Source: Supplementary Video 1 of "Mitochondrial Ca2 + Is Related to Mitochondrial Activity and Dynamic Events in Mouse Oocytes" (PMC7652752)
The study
The authors express a genetically encoded calcium probe in the mitochondrial matrix of mouse oocytes and film it during in vitro maturation and during artificial activation, to study how mitochondrial calcium relates to mitochondrial activity.

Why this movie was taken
It follows mitochondrial calcium during maturation. Oocytes from ICR mice were collected at the germinal vesicle (GV) stage, injected with Mt-GCaMP6s cRNA, held at that stage with milrinone for 4 h, then moved to milrinone-free M16 medium to mature. Mt-GCaMP6s (green) is targeted to mitochondria and is brighter when matrix calcium rises. Time-lapse confocal imaging. Top left: green fluorescence; top right: transmitted light; bottom left: overlay; bottom right: empty. The printed clock runs from 0 to about 16 h 30 min over 100 frames, which works out at about 10 min per frame if evenly spaced. Scale bar 54 µm.

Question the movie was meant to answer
Does the mitochondrial calcium signal change in level or location while the oocyte matures, and if so when and where?

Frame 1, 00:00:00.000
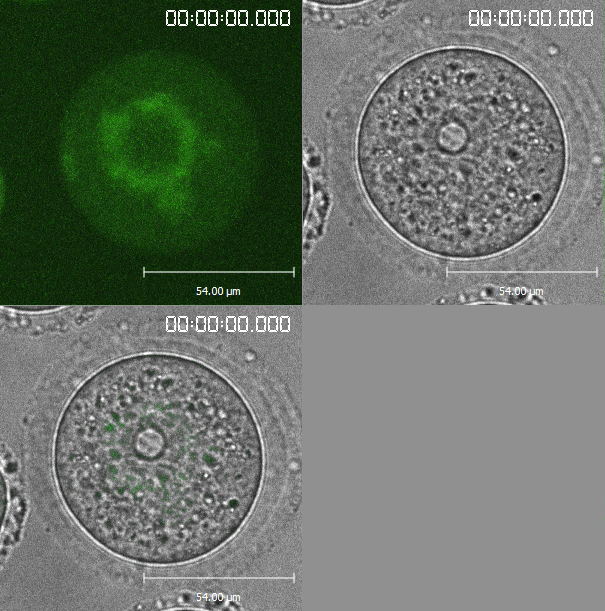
This fully grown mouse oocyte is still in meiotic prophase I arrest: its germinal vesicle is intact, with one large round nucleolus near the cell's centre, and no polar body is visible inside the zona. In oocytes generally, high cAMP holds this arrest by keeping CDK1 inactive. Milrinone sustains it by blocking the phosphodiesterase PDE3A, so washing it out should let cAMP fall, CDK1 switch on, the nuclear envelope break down, and a spindle form, migrate to the cortex and expel a polar body.

Mitochondria supply most of the ATP for this work. They also take up calcium through the uniporter, driven by their membrane potential, and matrix calcium in turn stimulates dehydrogenases that feed respiration. The movie asks whether that calcium changes as meiosis resumes.

At the start, the Mt-GCaMP6s signal is weak and concentrated in an uneven ring around the germinal vesicle, with an extension into the neighbouring cytoplasm and a small patch at the cortex. The nucleus itself is dark, as expected for a matrix probe. The ring probably reflects mitochondria gathered around the nucleus, but brightness combines mitochondrial density, probe amount and calcium, so it does not by itself show that perinuclear mitochondria hold more calcium. The faint haze elsewhere may be sparse mitochondria, untargeted probe or autofluorescence.

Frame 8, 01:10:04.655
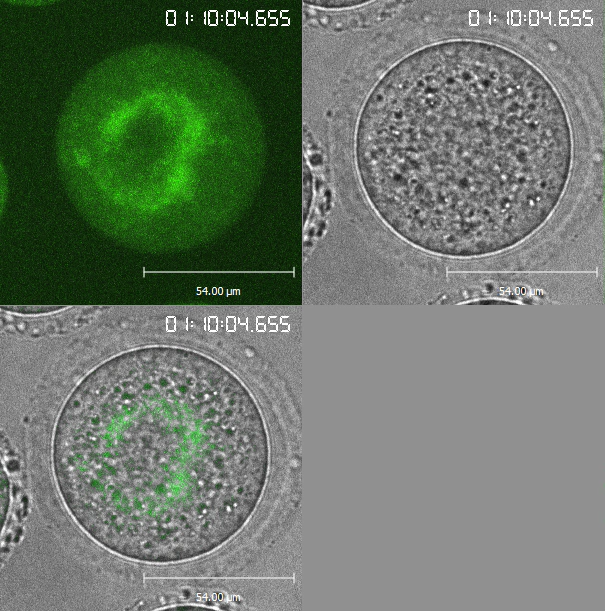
The oocyte has resumed meiosis: its nucleolus is still present at 40 min but gone by 50 min and stays absent, so germinal vesicle breakdown most likely fell in that window. This fits falling cAMP releasing CDK1, which phosphorylates lamins and nuclear pores and disperses the nucleolus. A focus shift alone is unlikely, because the nucleolus does not return.

The mitochondrial ring outlasts the nucleus. Signal briefly fills more of its interior at 50 min, then a dark centre clears again within a wider, elongated ring, thickest along one side. Mitochondria are probably being reorganised by microtubules around the condensing chromosomes and assembling spindle, though neither is labelled.

Mt-GCaMP6s brightens gradually from the first frames, before breakdown, with no obvious jump at that step. The cytoplasmic haze rises too, as does the neighbouring oocyte's signal. Higher matrix calcium could explain this, but so could continued translation of the injected cRNA; denser packing could add to the ring's brightest side.

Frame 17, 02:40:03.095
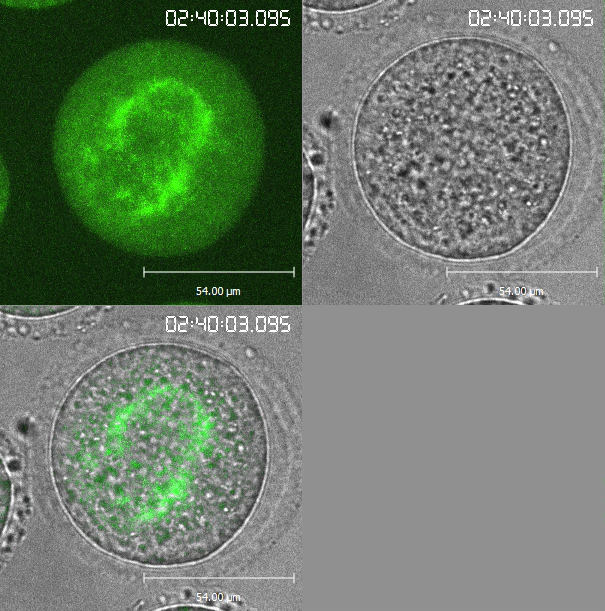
The oocyte is probably in early prometaphase I, building its spindle while mitochondria condense around that region. No polar body has formed, and the outline stays round. In mouse oocytes generally, many microtubule-organising centres first form a microtubule ball around the chromosomes, which becomes bipolar over several hours. Mitochondria gather around it through microtubule motors, which would place ATP production near the spindle.

The broad mitochondrial band tightens into a thinner, brighter arc around one end of the dark centre, clearest from about 2 h, and a dense mass persists toward the other end. The side opposite that mass breaks into separate clumps, and by 2 h 40 min some signal also fills the interior. This looks like mitochondria clustering locally, though a changing optical section could contribute.

Mt-GCaMP6s keeps rising smoothly, without a visible transient. The diffuse cytoplasmic signal rises with it, which favours continuing probe synthesis as at least part of the cause; a slow matrix calcium rise remains possible. The sharper arc could reflect packing alone.

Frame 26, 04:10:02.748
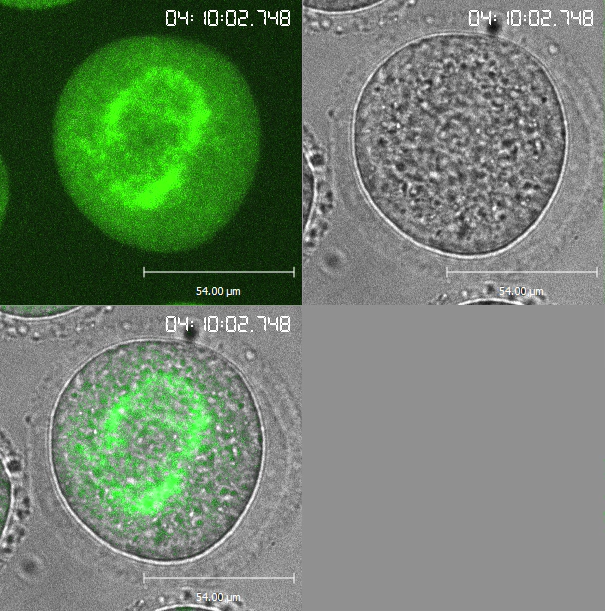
The oocyte is probably still in prometaphase I, elongating its spindle near the cell's centre. It has no polar body, roughly three hours after the likely breakdown window. Its outline is not quite constant: one side flattens slightly and the cell lengthens to about 79 by 75 µm around 3 h 40 min, then begins to round up by 4 h 10 min, perhaps through mild cortical tension or settling within the zona. The mitochondrial ring still encloses a darker interior near the middle and has not shifted toward the cortex, so nothing here indicates spindle migration yet. That interior is wide enough to hold a meiotic spindle, but its chromosomes and microtubules are unlabelled.

Mitochondria hold the same overall arrangement while gathering further. The arcs along both flanks thicken, reversing the earlier thinning, and the elongated mass at one end becomes shorter, thicker and brighter, mainly from about 3 h 40 min. Continued microtubule-based clustering is a likely cause.

Mt-GCaMP6s rises slowly, with no visible transient, though ten-minute sampling would miss brief ones. Haze and bright clusters rise in similar proportion, by about a quarter, and a neighbouring oocyte brightens too. That points to a cell-wide cause, either probe build-up or slowly rising matrix calcium, rather than a gain confined to the clusters; the brightest mass nears display saturation, hiding its true level.

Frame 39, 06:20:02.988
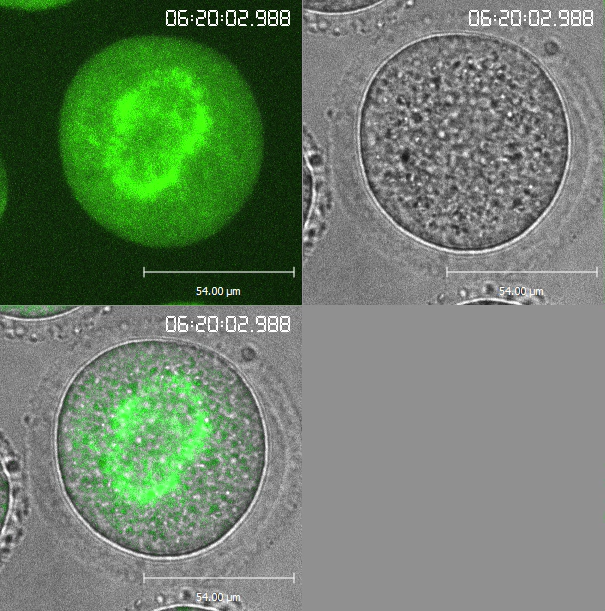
The oocyte is probably in late prometaphase or metaphase I, with mitochondria packing into a more compact shell around the presumed spindle. About five and a half hours after likely nuclear breakdown, it has no polar body, and the ring still surrounds the cell's centre, so spindle migration is not evident.

The ring closes gradually. The flank that was broken into clumps joins into a nearly continuous band by about 6 h, as scattered signal outside it thins, and the bright end mass draws inward, shortening the ring. Its darker interior shrinks and partly fills. Microtubule motors probably pull outlying mitochondria inward as the spindle organises, although a small change in optical section could also alter the interior.

Mt-GCaMP6s shows no transient at this sampling, and the haze is nearly level, suggesting that probe build-up has slowed. The brighter flanks therefore fit redistribution of mitochondria at least as well as rising matrix calcium.

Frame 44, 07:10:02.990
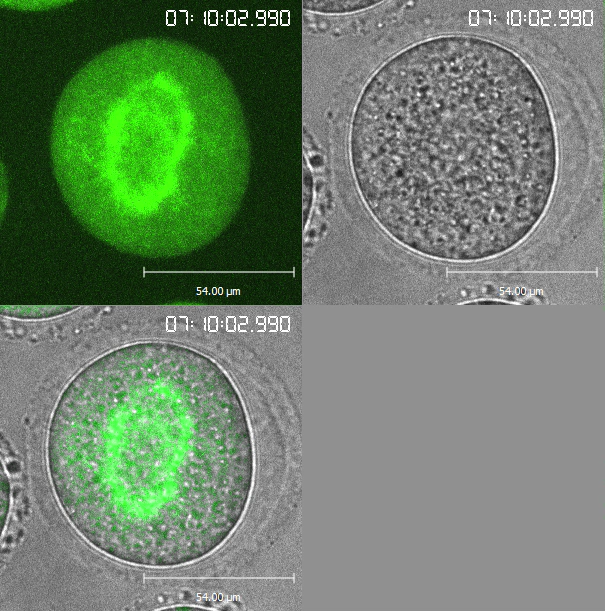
The oocyte is changing shape more strongly than before, perhaps because actomyosin tension in its cortex has become uneven late in meiosis I. From about 6 h 40 min one side flattens and draws away from the zona, widening the perivitelline space there, and the cell becomes elongated parallel to that side, to about 80 by 73 µm. This exaggerates the milder elongation seen around 3 h 40 min, which largely eased without a division, so the deformation alone does not mark approaching cytokinesis. In mouse oocytes generally, actin and myosin remodelling changes cortical tension before division, but neither is labelled, and simple settling within the zona could contribute. There is still no cleavage furrow or polar body.

Mitochondria remain around the presumed spindle in a narrower, more continuous oval, now with both flanks well filled. Its long axis turns to run nearly parallel to the flattened side. The oval shifts along with the cell and stays central, so this could be whole-cell rotation rather than spindle movement; spindle migration is still not evident.

Mt-GCaMP6s shows no transient, and the haze is nearly level, so the shape change is not accompanied by a detectable jump in mitochondrial calcium.

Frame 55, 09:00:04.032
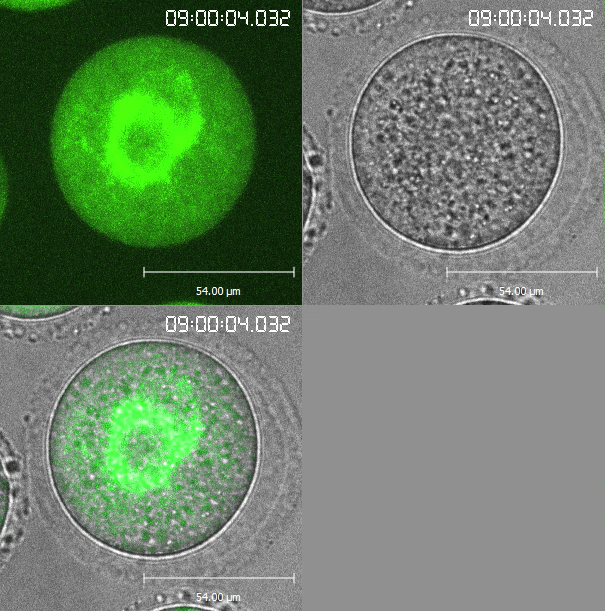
The oocyte is probably in or near metaphase I, and its mitochondria are packing more tightly around the presumed spindle. The oval changes little until about 8 h, then tilts and shortens, fastest after 8 h 20 min. By 9 h most mitochondria form a thick, nearly round ring with a smaller dark centre, while the far arc thins into a faint side extension. Motor-driven clustering could do this, but a spindle turning toward end-on view, or a shift in optical section, would also round the ring. It remains near the cell's centre, with no clear cortical migration, furrow or polar body.

The flattened side gradually bulges back until the cell is nearly circular. This reversal weakens my earlier link to pre-division cortical tension; temporary deformation or cell rotation is equally plausible.

Mt-GCaMP6s brightens locally as the ring thickens, while the haze stays nearly level. That favours mitochondrial packing, although display saturation could hide a local calcium rise.

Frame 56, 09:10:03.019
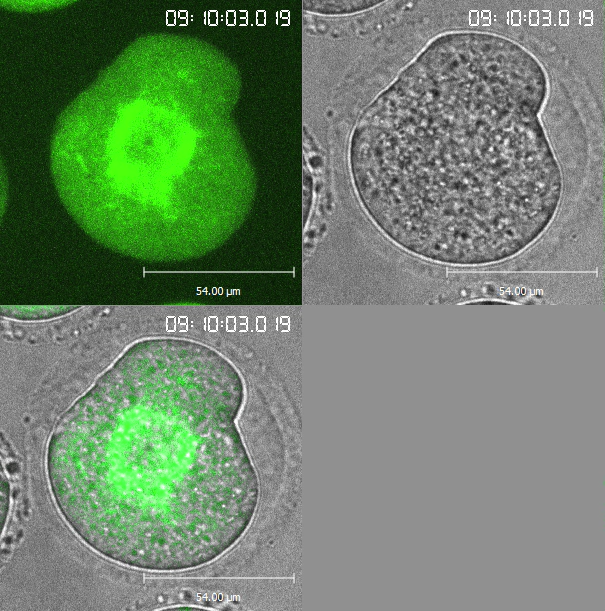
The oocyte has probably entered anaphase I and begun asymmetric cytokinesis. Within one ten-minute interval, its round cortex develops a sharp indentation on one side and a flattened shoulder across from it, setting off a broad lobe. In dividing oocytes, falling CDK1 activity and spindle signals activate RhoA, which drives an actomyosin ring. About eight hours after likely nuclear breakdown, the timing fits. The lobe is still broadly continuous with the cell, so no polar body has separated; a transient cortical contraction remains possible.

Most mitochondria stay in the main cell body, just behind the presumed division plane, while the lobe receives only sparse signal. Keeping them there would preserve the egg's mitochondrial supply. Their side extension largely disappears, a tail forms away from the lobe, and the ring's interior fills in, perhaps as the spindle reorganises or the optical section changes.

Mt-GCaMP6s shows no cell-wide jump with this rapid shape change. Brightening inside the ring could reflect mitochondria moving inward, and saturation hides any local calcium rise.

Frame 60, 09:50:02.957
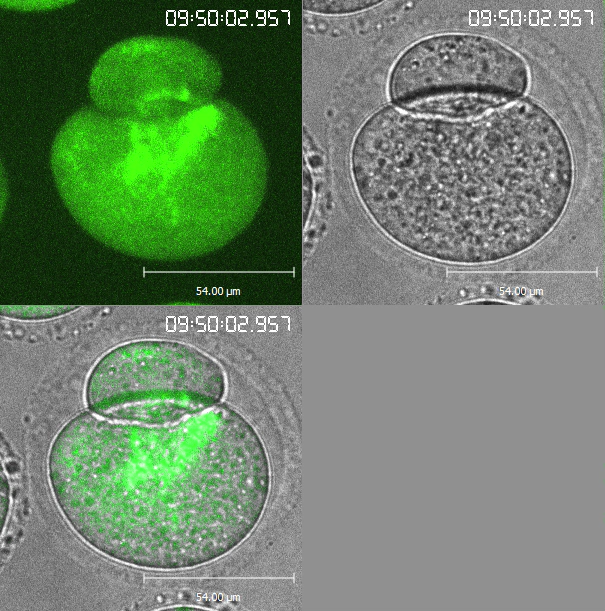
The oocyte has completed the visible part of its first asymmetric division, extruding a large polar body. By 9 h 20 min the furrow has cut in from both sides, and the lobe then stays rounded against the oocyte, ruling out the transient contraction I left open. Final abscission cannot be seen. The polar body is nearly 50 µm wide, which fits division by a spindle that never fully reached the cortex, as in other oocytes with impaired spindle migration.

At 9 h 20 min mitochondria arch through the neck around a dark zone, probably the anaphase spindle. Most stay in the oocyte, but a thin arc remains in the polar body. From 9 h 30 min the oocyte's mass becomes V-shaped, then one arm lengthens into a dense rod reaching the cortex beside the junction. Mitochondria may be following remodelled microtubules as meiosis II begins.

Mt-GCaMP6s shows no cell-wide jump and the haze stays nearly level, so redistribution dominates; saturation still hides calcium changes within the rod.

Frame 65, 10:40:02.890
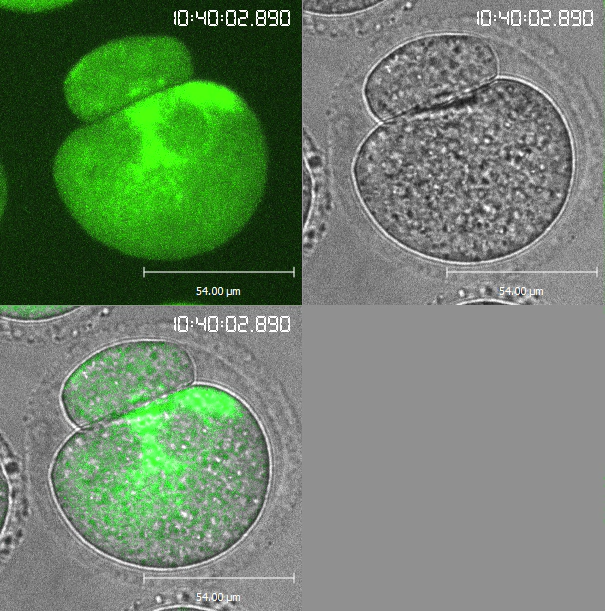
The oocyte is probably reorganising for meiosis II, with its mitochondria regrouping beside the first polar body. From 10 h to 10 h 20 min the rod shortens into a dense cortical mass next to the junction while the inside of the V fills. By 10 h 30 min that central cluster narrows into a column reaching the junction, and the cortical mass spreads into a cap. Together they arch over a round, mitochondria-poor zone about 15 µm across by 10 h 40 min. This zone could hold the assembling meiosis II spindle, but it is unlabelled, and rotation of the mass through the optical section could also reveal it.

The polar body shifts away from the cap, most abruptly around 10 h 20 min, and flattens against the oocyte, whose neighbouring cortex bulges outward. Cortical actomyosin or rotation within the zona could cause this. The polar body's mitochondrial arc is reduced to a few spots near the junction.

Mt-GCaMP6s again redistributes without a cell-wide jump. The saturated cap cannot distinguish packing from higher calcium.

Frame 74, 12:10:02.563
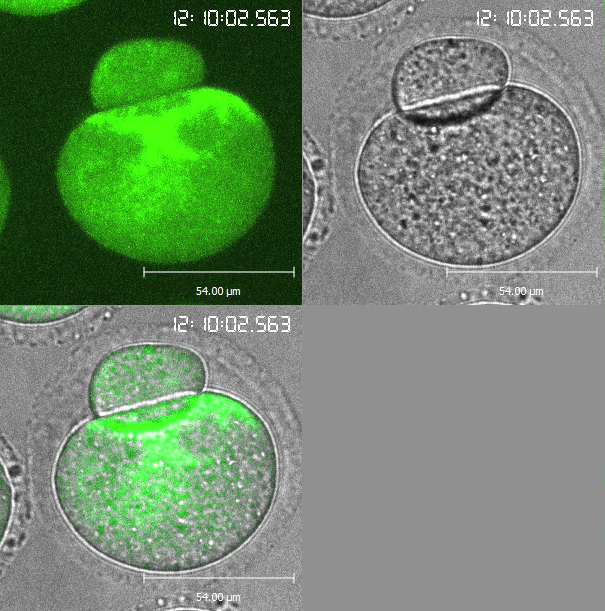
The oocyte is probably still building its meiosis II spindle, with mitochondria gathering along the cortex beneath the first polar body. The central column thickens and shortens until about 11 h 20 min. From then on, a second arm grows along the cortex on the side away from the cap, and by 12 h 10 min mitochondria form an almost continuous layer with a short central stalk. Motor-driven transport could supply it, as could cortical actin flow.

A second mitochondria-poor zone now lies under the new arm, while the first loses its round outline from about 12 h. This weakens my suggestion that the first zone held the spindle; both may be cytoplasm left between mitochondrial arms.

The polar body rounds up, narrows its contact with the oocyte and moves back toward the cap side. A dim strip opens between it and the mitochondrial layer, either mitochondria-poor cortex or a tilted junction seen in overlap. Its bright mitochondrial spots largely disappear.

Mt-GCaMP6s shows no cell-wide transient. From about 11 h the oocyte brightens by some 5%, but the polar body, the neighbouring oocytes, the empty medium and the transmitted light all brighten too, so at least part of this is a change in illumination or detection rather than calcium. Redistribution still dominates within the oocyte, and saturation hides calcium changes in the layer.

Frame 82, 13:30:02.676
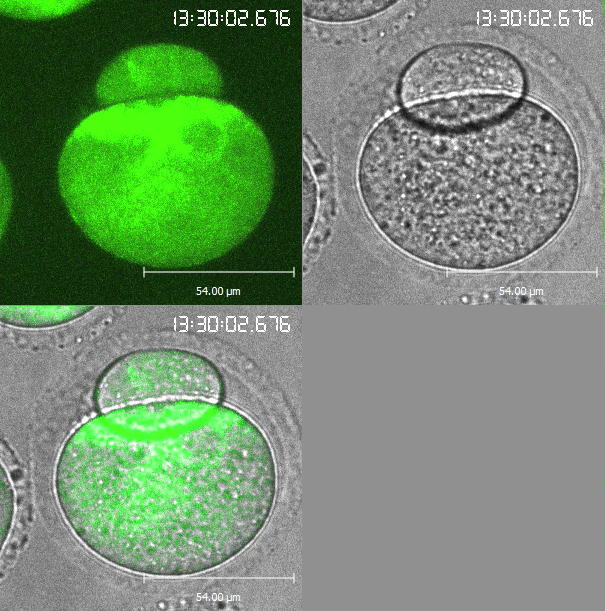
The oocyte is probably organising its meiosis II spindle, with mitochondria enclosing a compact zone beside the cortex. The mitochondria-poor area under the original cap becomes distinctly round by 12 h 40 min, then gains a thin, nearly complete mitochondrial rim about 16 µm across. This revives my earlier suggestion that it holds the spindle, perhaps seen end-on. A re-formed nucleus is less likely, since transmitted light shows no nuclear outline or nucleolus. The zone under the opposite arm stays open, so it is probably just sparse cytoplasm.

Mitochondria also thicken the layer along the cortex, mostly on that opposite side, and largely fill the dim strip beneath the polar body. The polar body shifts gradually toward the cap side and overlaps the oocyte, so a changing view of the junction may contribute. A small bright mitochondrial patch reappears inside it late on.

Mt-GCaMP6s brightens throughout the oocyte by about a tenth, including the peripheral haze, without a transient. The neighbouring oocytes brighten at least as much, and the medium and transmitted light creep up with them, so this is probably in large part a continuing change in illumination or detection. It cannot be read as a rise in matrix calcium, and it also makes the cortical layer look fuller by pushing more of it into saturation.

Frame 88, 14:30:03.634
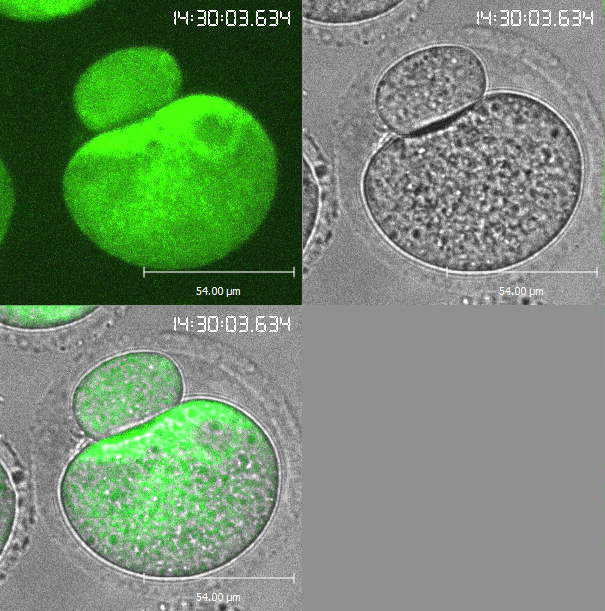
The oocyte is probably settling toward metaphase II, with mitochondria still enclosing the presumed spindle zone beside the cortex. The zone stays round and keeps its position under the cortex while the cell changes shape, so it is a lasting structure rather than a passing gap. Its rim becomes patchier and broader from about 14 h. A spindle seen end-on remains likely but unproven.

The polar body swings away from this zone and rotates, mainly after 13 h 50 min. The oocyte's cortex dents beneath it and bulges over the zone, perhaps through cortical tension or rotation within the zona. Their overlap shrinks to a narrow junction, which supports the tilted view I suspected behind the dim strip. The cortical mitochondrial layer bends with the dent.

The polar body's mitochondrial patch fades. Its diffuse Mt-GCaMP6s signal starts to brighten at 14 h 10 min, peaks at 14 h 20 min about a quarter above its 14 h level, and is nearly back by 14 h 30 min. The oocyte and its neighbours gain only a few per cent at that moment, so the shared change in illumination or detection does not explain it; a brief calcium rise is possible, but so is a new optical section through the rotating polar body. The oocyte itself stays on a bright plateau that its neighbours share, with no transient of its own.

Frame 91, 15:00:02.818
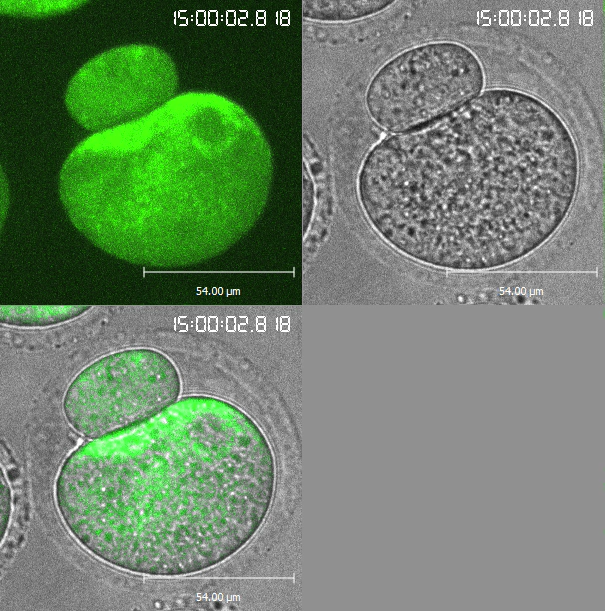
The oocyte is probably approaching or already in metaphase II arrest, since its overall organisation now changes only slightly and no second division begins. In mouse eggs, Emi2 inhibits the APC/C at this stage, keeping cyclin B and CDK1 activity high until fertilisation or activation [PMC1794241].

Mitochondria still surround the presumed spindle zone beside the cortex. The zone becomes clearer from 14 h 40 min, and its inward-facing rim narrows into a more distinct arc, partly reversing the earlier broadening. Mitochondria excluded from the spindle could explain this, as could a small change in optical section; with less of the image saturated, the rim would also look sharper. Transmitted light still shows no nuclear outline or nucleolus there.

The polar body presses more evenly against the oocyte: the dark gap at their junction thins, while the cortical dent and the mitochondrial layer beneath it persist.

Mt-GCaMP6s dims by about a tenth across the whole oocyte between 14 h 30 min and 15 h, not only in the centre. The polar body and neighbouring oocytes dim as much or more, and the empty medium and transmitted light fall with them. This largely undoes the slow brightening that began near 11 h, so both probably reflect illumination or detection. It gives no evidence that matrix calcium fell.

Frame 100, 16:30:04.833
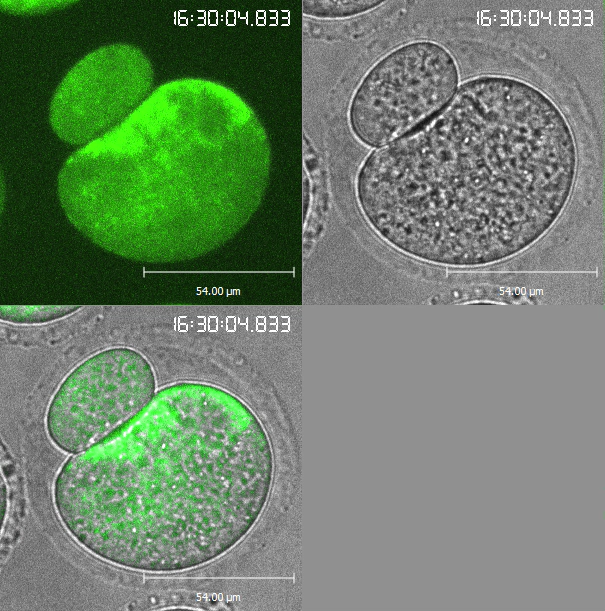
The oocyte probably ends the movie in metaphase II arrest, though no spindle or chromosomes are labelled: it neither divides again nor shows a re-formed nucleus. The presumed spindle zone stays beside the cortex, but mitochondria no longer enclose it. Its inward rim fragments gradually after 15 h 20 min and opens to the cytoplasm, while mitochondria build up along its cortical side, forming a dense patch on the far flank by 16 h. Mitochondria may be moving outward along microtubules or with cortical actin flow, although a turning spindle or shifted optical section could also open the rim.

The polar body slowly rotates, and the dent and mitochondrial layer beneath it tilt together, suggesting that the pair partly turns within the zona. The layer's inner edge becomes streaky.

Mt-GCaMP6s dims slightly but shows no cell-wide transient to the end. Over the whole movie, an early gradual rise gives way mainly to relocation, from around the nucleus to the cortex near the polar body; the later rise and fall between about 11 h and 15 h is shared with neighbours, medium and transmitted light, so I set it aside as probably not calcium. Without a calcium-insensitive mitochondrial reference, calcium cannot be separated from mitochondrial density or probe amount.

